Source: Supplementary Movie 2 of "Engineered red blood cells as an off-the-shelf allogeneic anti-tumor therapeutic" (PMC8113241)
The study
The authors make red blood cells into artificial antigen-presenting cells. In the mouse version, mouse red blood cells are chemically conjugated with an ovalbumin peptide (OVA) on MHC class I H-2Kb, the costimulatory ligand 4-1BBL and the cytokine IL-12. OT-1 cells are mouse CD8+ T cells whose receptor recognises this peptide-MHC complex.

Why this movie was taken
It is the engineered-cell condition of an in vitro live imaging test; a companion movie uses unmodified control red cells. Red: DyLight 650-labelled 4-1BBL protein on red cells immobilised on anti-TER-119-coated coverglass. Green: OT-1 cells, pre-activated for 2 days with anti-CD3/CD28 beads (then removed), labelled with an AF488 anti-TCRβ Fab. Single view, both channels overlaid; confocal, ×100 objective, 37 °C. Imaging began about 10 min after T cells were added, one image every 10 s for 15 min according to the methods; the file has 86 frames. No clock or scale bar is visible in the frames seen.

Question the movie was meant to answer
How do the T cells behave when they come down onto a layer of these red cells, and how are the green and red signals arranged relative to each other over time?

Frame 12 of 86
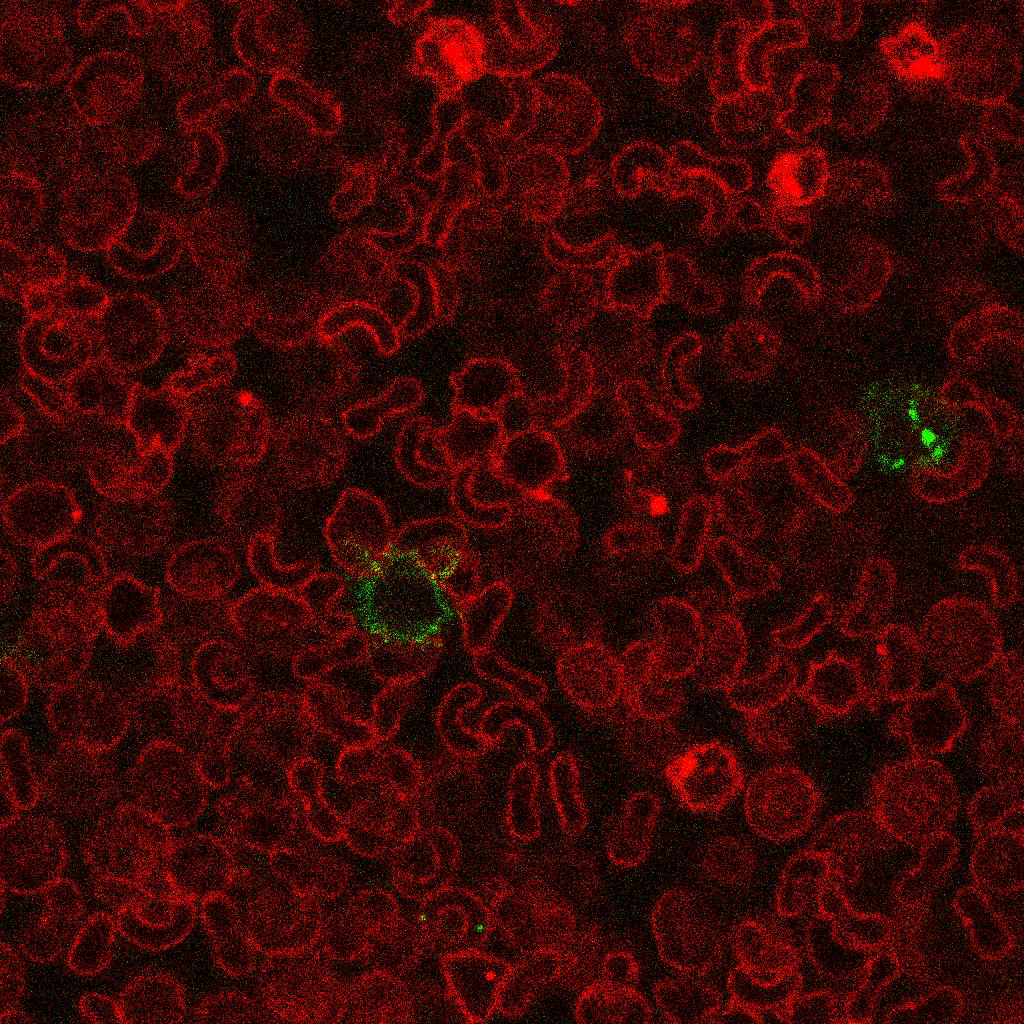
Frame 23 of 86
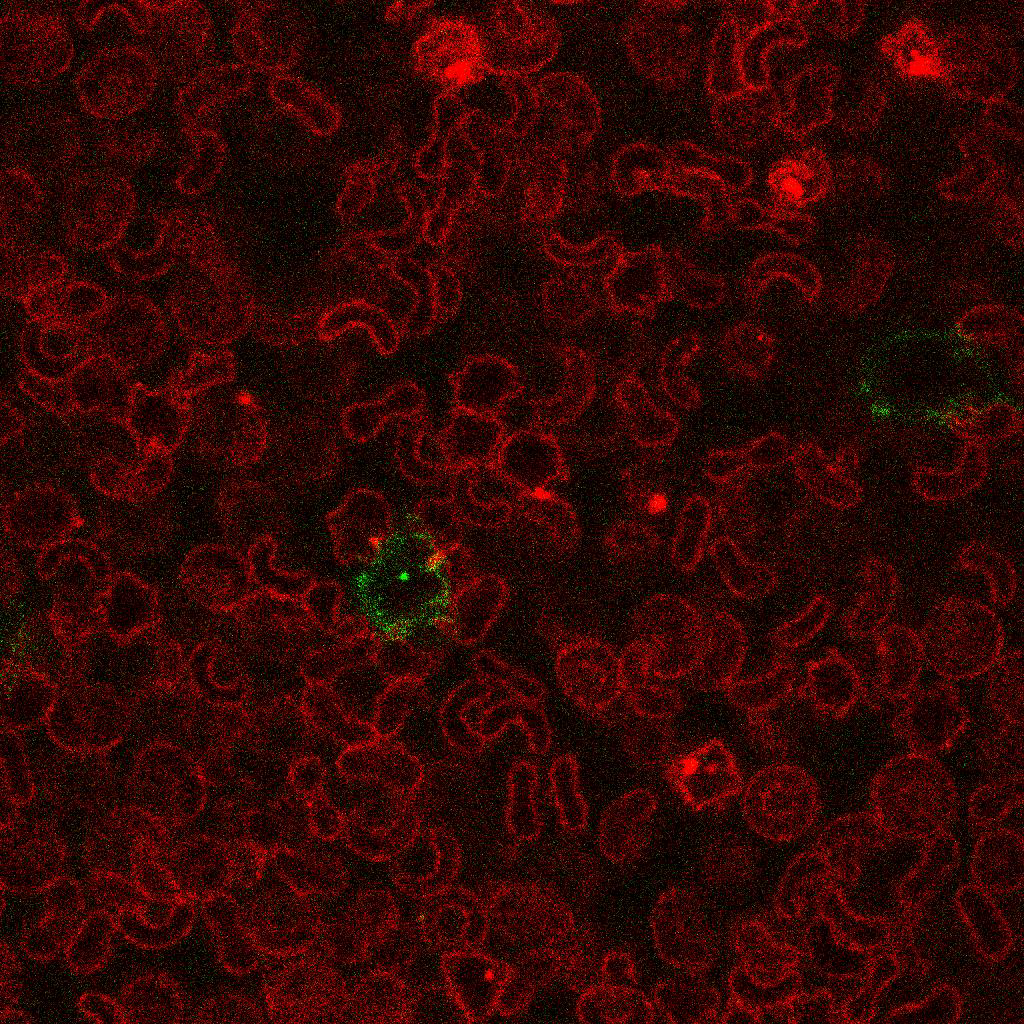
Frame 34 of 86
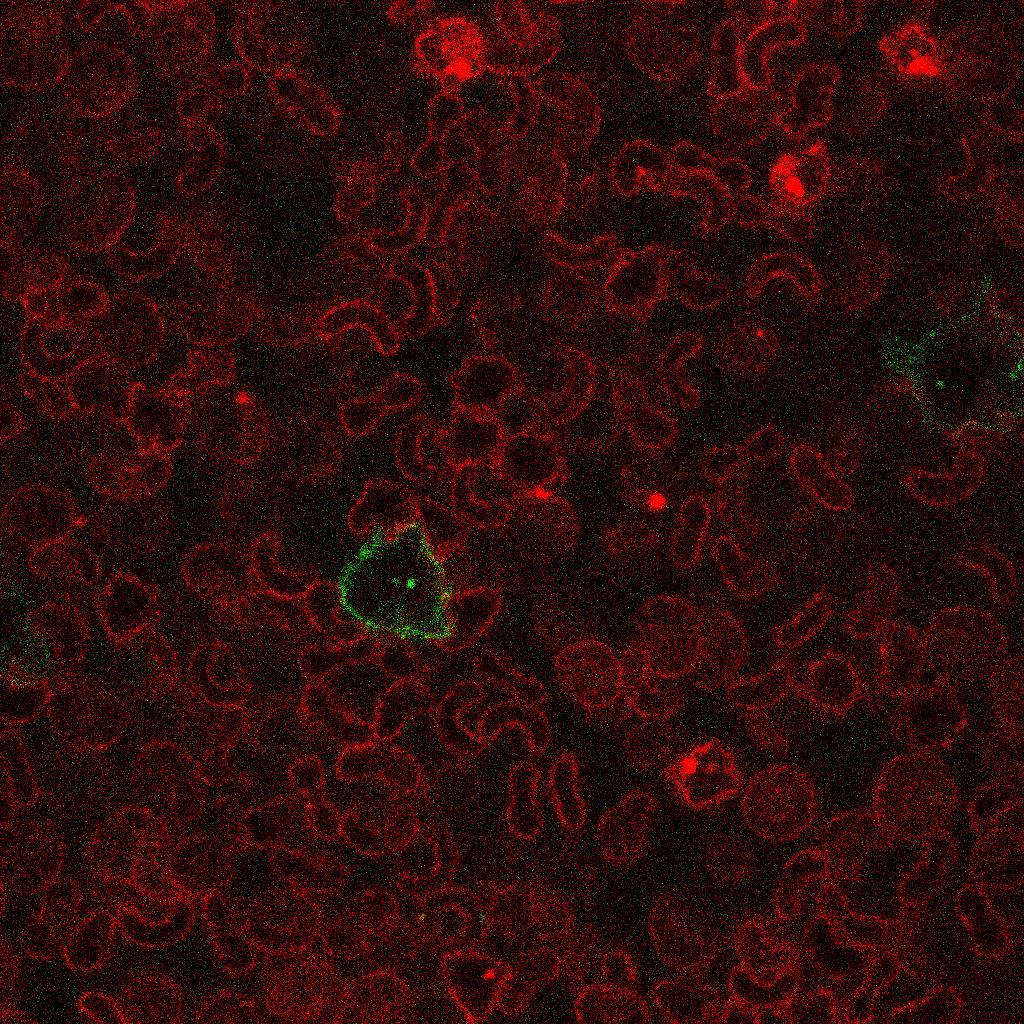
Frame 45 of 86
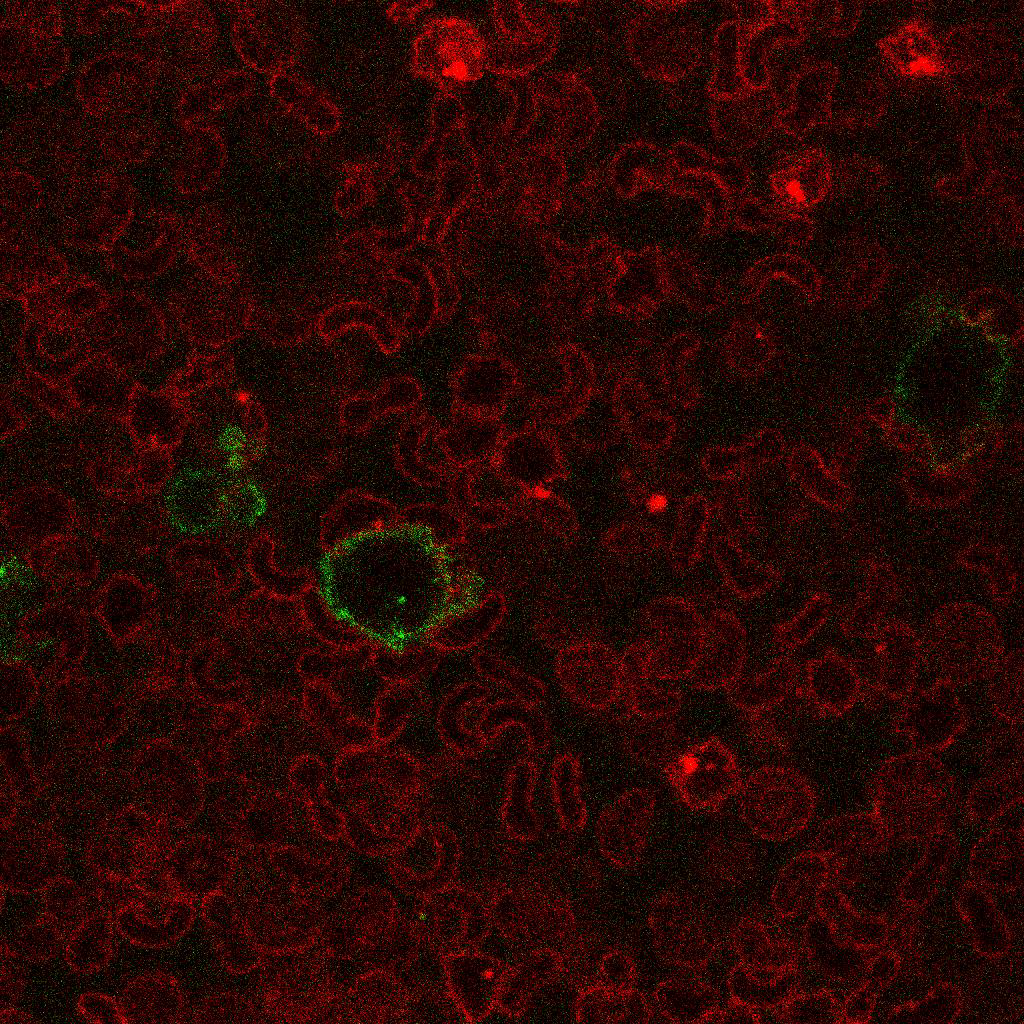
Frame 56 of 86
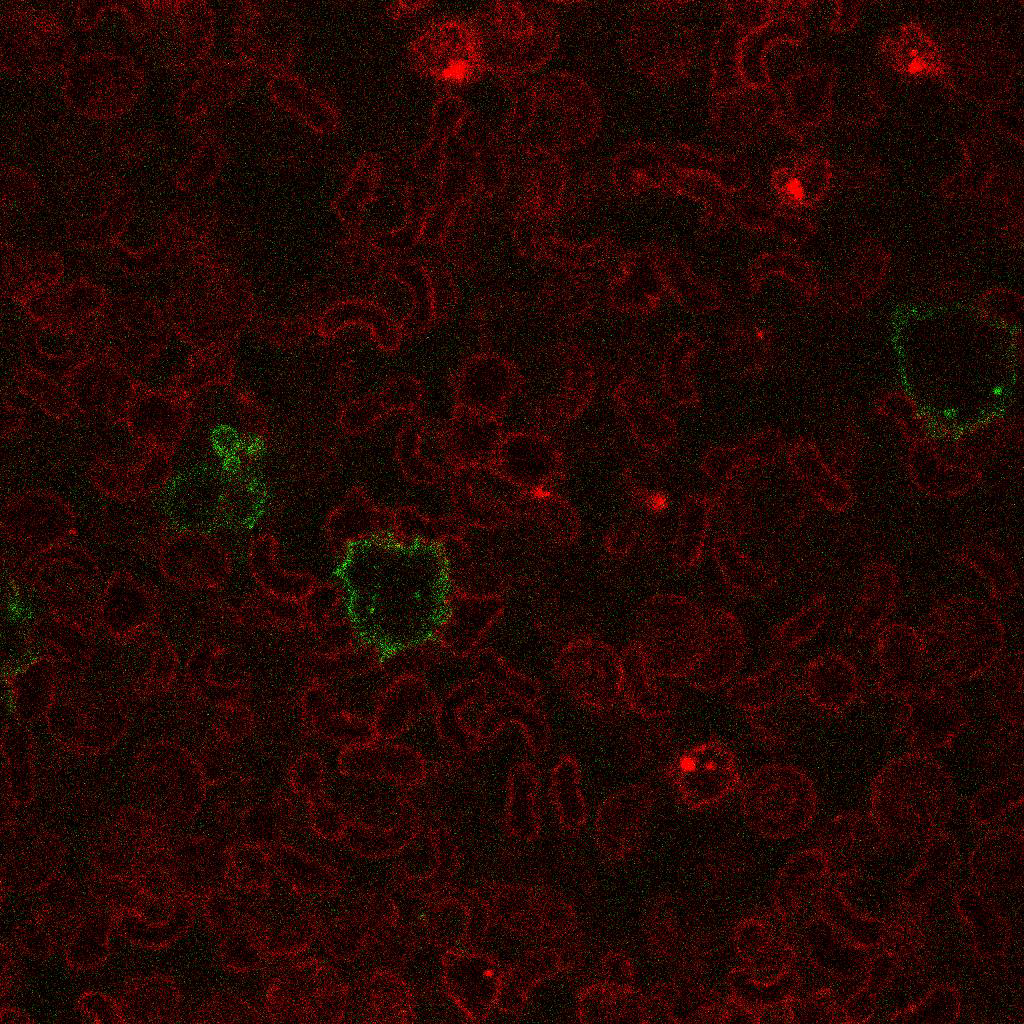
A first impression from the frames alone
The contact 4-1BBL spot and a contact-free spot appear together early but come apart later. Seen: compact 4-1BBL spots flicker on red cells that no T cell touches. Around frames 12-13, 45 and 68 such a spot is bright while the contact spot is also present, which suggests shared focus changes. In frames 34-39 the reference spot is bright and the contact spot is missing. In frames 71-76 the contact spot is strong while the reference spot is gone. Inference: focus alone does not explain the contact spot in those windows, so local tilting of the bent red cell, or ligand gathering by 4-1BB, must contribute. The spot is TCR-poor, so any gathering would be costimulatory and separate from TCR. The reference spots give the movie an internal control that the notes did not use.

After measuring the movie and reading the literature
Bright spot under one T cell, cause untested
At one of eight T-cell sites a bright 4-1BBL spot on a dented red cell comes and goes independently of a spot on another red cell, so whole-field focus alone cannot explain it, but no test in this movie can tell ligand gathering from a fold or speck being moved.

What cannot be tested comes first: this movie has one plane, one red label, no neutral membrane dye and no 4-1BB image or blockade. It therefore cannot separate ligand gathering from a fold or aggregate moving through focus.

The observation is confirmed. The contact spot exceeds z=9 in 31 of 85 frames. In 34-39 it is 4.5-7.5 while the reference is 12-15; in 70-76 it is 9-17.5 while the reference is 2-4. Two details are weaker than stated: in frame 12 the contact is at noise and in 68 it is weak. None of 97 T-cell-free boxes of the same size equalled it in on frames or late brightness, so it is unusual.

The first inference, that focus alone is not enough, is supported at this one site. The reference follows a whole-field focus proxy (rho 0.81); the contact does not (0.11). The contact jumps with the reference steady in 11 frame pairs, for example 39-40. The 70-76 window is weaker evidence than it looked: the field changes too, and the reference is lost for good after 68, with T-cell blebs beside it.

The second inference, ligand gathering, is untested. What is seen is a red cell folded around a T cell and changing shape, with the bright site on its edge. A fold or aggregate moved in and out of the plane explains this most simply, but that is inference. Of 8 T-cell zones only this one has a recurrent spot not seen before the T cell came, and 31 of its 32 spot frames are at one site on one red cell. General gathering at contacts would be expected to recur. Jumps of this kind also occur without a T cell, at 2 of 10 flickering free sites.

Evidence against my reading: none of those 10 sites shows the full pattern. The nearest, x245,y886, is dark in 34-39 and bright in 70, 73 and 75-78, but off in 71, 72 and 74 when the contact is on. The contact also brightens relative to fading rims, 3.5 to 4.9, although that free site gains similarly, 2.7 to 3.9. TCR-poor fits gathering, fold or aggregate equally.

The control movie uses another dye and has little contact. The paper reports only overlap of T-cell and red-cell signal (Fig. 2f). Membrane folding as a source of false clusters is known (PMC11217499), as is 4-1BB receptor clustering by agonists (PMC8222242). What remains is one example, useful mainly as a caution. A z-stack with a neutral dye and 4-1BB blockade would decide.

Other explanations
4-1BB gathering of 4-1BBL (about 15%, inferred): for, the spot is at a T-cell contact, TCR-poor, unmatched in 97 T-free boxes, and gains relative to rims (about 3.5 to 4.9). Against, 1 of 8 T-cell zones and one site on one red cell; a T-free spot gains similarly, 2.7 to 3.9; it vanishes within 10-30 s. 4-1BB was not imaged or blocked.
Whole-field focus alone (about 10%): for, reference rho 0.81 with the focus proxy and a field change at 69-76, where spots at different depths could come apart. Against, contact rho 0.11 and 11 contact jumps with the reference steady.
Other (about 5%), for example label taken up by the T cell: not tested.
Green bleed-through: not supported, green is low at the spot. Noise or splice: rejected by null boxes and exclusion of frame 67.

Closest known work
Nearest opened: PMC11217499. Same: folded membrane makes evenly spread proteins look clustered, and a membrane marker (DiI) tells false from true clusters. Differs: super-resolution on HT29 cells, no T cell or red cell. Left as new: only one example at one T-cell contact, cause untested.
PMC8113241 (source, opened): same movie, overlap only.
PMC8222242 (opened): agonists cluster 4-1BB. Differs: the receptor on Jurkat cells, not ligand on a red cell.
PMC3284572 (opened): ligand mobility on bilayers controls TCR-complex accumulation; no red cells.
PMC9263355 (opened): galectin-3 crosslinks 4-1BB; word search found no relevant imaging.
PMC8786313 (CD28 clusters): abstract only. Eight searches found no report of 4-1BBL gathering on red cells.

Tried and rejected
My first version said untouched spots behave alike and called the finding an artefact. A uniform count does not support that (0 of 10 sites meet the full pattern, 0 of 97 boxes match), so I withdrew it. Predicting spots from focus-matched frames failed its positive control (reference R2 -0.07) and is not used. The reference is not a clean control late: T-cell blebs lie within 25 px in several frames from 41 on, and it never returns after 68 although the focus proxy recovers. The focus proxy is the first component of image change and explains only 5% of detrended variance. Movie 1 as a neutral-dye control: rejected, different dye and little contact.

